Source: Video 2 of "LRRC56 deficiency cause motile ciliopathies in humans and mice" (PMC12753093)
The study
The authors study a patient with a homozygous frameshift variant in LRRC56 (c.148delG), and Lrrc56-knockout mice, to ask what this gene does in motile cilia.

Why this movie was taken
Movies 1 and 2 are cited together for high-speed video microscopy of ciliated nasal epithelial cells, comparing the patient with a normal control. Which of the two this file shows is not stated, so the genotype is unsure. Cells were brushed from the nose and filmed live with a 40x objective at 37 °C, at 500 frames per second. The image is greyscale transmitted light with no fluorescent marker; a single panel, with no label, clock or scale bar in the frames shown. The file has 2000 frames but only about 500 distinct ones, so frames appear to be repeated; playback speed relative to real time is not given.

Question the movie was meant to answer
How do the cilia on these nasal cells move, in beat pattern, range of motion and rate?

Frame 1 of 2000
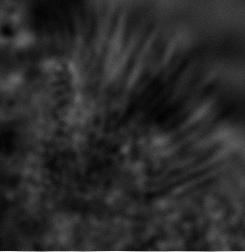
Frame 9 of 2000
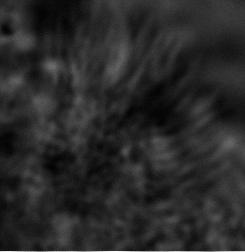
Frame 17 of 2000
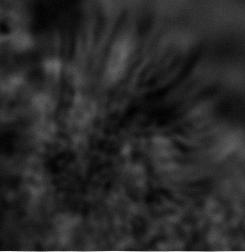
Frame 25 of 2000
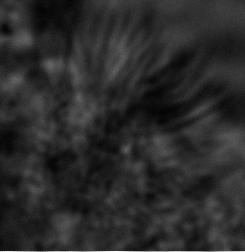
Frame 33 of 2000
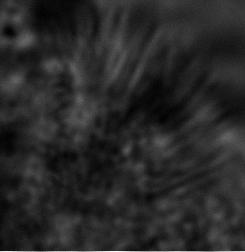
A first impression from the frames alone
Adjacent parts of one cell cluster keep different beat rhythms without locking. Frames and earlier measurement: the kymograph shows the rounded body oscillating about every 31 frames throughout, while the tuft cycles about every 33.4 frames, so the body gains roughly four cycles over the file. The ratio does not depend on the uncertain real-time frame rate. Established knowledge: ciliary frequency is set by each cell's own state (ATP, calcium, cyclic nucleotides, dynein content), and hydrodynamic coupling can entrain cilia only when the frequency mismatch is small relative to coupling strength. Inference: a second ciliated cell probably drives the body, and a mismatch of about 6% was too large to lock here. In a patient sample, cell-to-cell differences in dynein content could contribute, but a healthy brushing could show the same.

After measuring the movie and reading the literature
Two side-by-side cilia groups keep different rates
In one small clump of nose cells, two side-by-side groups of cilia beat about 6.5% apart in rate and drift through each other four times without locking, as patches of ciliated cells are already known to do in other tissues.

Three tests that the biology needs could not be run: no membrane marker shows where one cell ends, no depth series shows whether the two ciliary groups touch, and no genotype label says whose cells these are. What follows is one cluster with two domains.

Within it, cilia keep two rhythms. Of 2,854 strongly rhythmic pixels, 1,319 follow a 31.3-frame period and 1,534 a 33.4-frame one, with none between and one elsewhere. The faster pixels lie on the left, including the rounded body, the left edge of the ciliary fan and cells below; the slower fill the rest of the fan. The division is not perfect: 53 of 1,896 strong pixels in the outer zones are of the other class, and the middle is mixed, as expected if cilia overlap in projection. The fair contrast is thus left group against right group, not body against tuft.

The first reader's kymograph was less secure than it looked. Debris, background and cells all shake vertically every 32.3 frames, and this shake dominates the body's raw vertical motion. It does not create the two rhythms. Registration on the whole frame, on debris or on the lower middle gives the same classes in 98-99% of shared pixels, although debris registration leaves more intermediates (39 of 2,694). A still image given only the shake shows neither rhythm, and a simulated smooth gradient shows abundant intermediates.

The left group gains four cycles, slowing at times to 0.55 of the mean slip but never stopping. Strong coupling would have been seen; weak coupling would not. Neither rate is constant, each quickening by about 1%, and they wander together, through frame timing, shared conditions or weak coupling.

The likeliest account is two cells, or groups of cells, with different rates and too little coupling to lock. Volvox pairs with an 8.2% mismatch lock when close and drift when apart, so a hidden difference in depth is a serious rival.

Video1, the only comparable movie, has three local rhythms, each concentrated in one region, but a slow field-wide motion makes its map less reproducible (70-84% agreement between halves). Neither strip has a stated genotype, so nothing links this to LRRC56.

The source paper gives a mean frequency and a qualitative pattern only; Figures 1 and 6 and the supplied supplements add nothing on this, and its frequency table was not supplied. Stable frequency patches limiting synchrony are already shown in zebrafish nose. What remains is a human example, with its drift counted.

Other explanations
1) Stage or camera vibration makes the second rhythm: the shake is real but separate. Shake alone gave 0 of 3,833 strong pixels at either rate raw, and none registered. About 1%.
2) Playback artefact: cannot make two simultaneous rates in one image; it could cause the shared wander. About 1%.
3) Two groups at different depths, overlapping in projection: fits the mixed middle; not testable without depth. About 15%. Still two rhythms, but failure to lock would then mean little.
4) Smooth gradient in rate: the control gradient gave 4,350 of 6,396 intermediates; the movie 0 of 2,854 at the same threshold (39 of 2,694 with debris registration). About 2%.
5) Genotype effect on cell-to-cell variation: one strip each, unlabelled; cannot be tested.

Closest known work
Nearest: PMC9940908 (opened), zebrafish nose. CBF is heterogeneous but in stable frequency patches; the CBF of one cell fits its patch better than the rest; heterogeneity limits synchrony to local domains. Left as new here: only that a human nasal brushing shows such a border, with the drift counted (4 cycles). Fish work identified cells; this movie cannot.
PMC4113993 (opened), Volvox pairs: 8.2% mismatch drifts when far apart, slips at intermediate distance, synchronises close up. Differs: isolated cells at known distances.
PMC6467870 (opened), human airway culture: says broad CBF distributions can occur within a sample; measures coordination length. Differs: no border followed.
PMC10394421 (opened): per-pixel CBF maps in mammalian culture, a method paper.
PMC11870595 (opened), mouse ventricle: domains of coordinated ciliary motion, differing in beat orientation.
PMC11832119 (opening in search only): Lrrc56-/- mouse with dynein arm defects.

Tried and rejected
Full-resolution FFT ran out of memory, redone on a 3-px grid. Unregistered maps suggested a third domain at 32.3 frames and staircase phase curves: image shake. A bottom-edge strip at 32.3 after registration is an edge effect and was cut. Apparent dependence of slip on phase (1.74-2.43 x10^-3 cycles per file frame) did not exceed its null; simulated coupling of 0.2, 0.5 and 0.9 of the locking threshold gave 0.21, 0.55 and 1.20, so only the stronger two would be seen. My earlier wording 'very steady' and 'touching' is withdrawn: rates drift about 1% and contact cannot be seen. My earlier Video1 list of rhythms included harmonics of its 134-frame rhythm and is narrowed. Brightness flicker was not used for frame rate: several alias solutions.

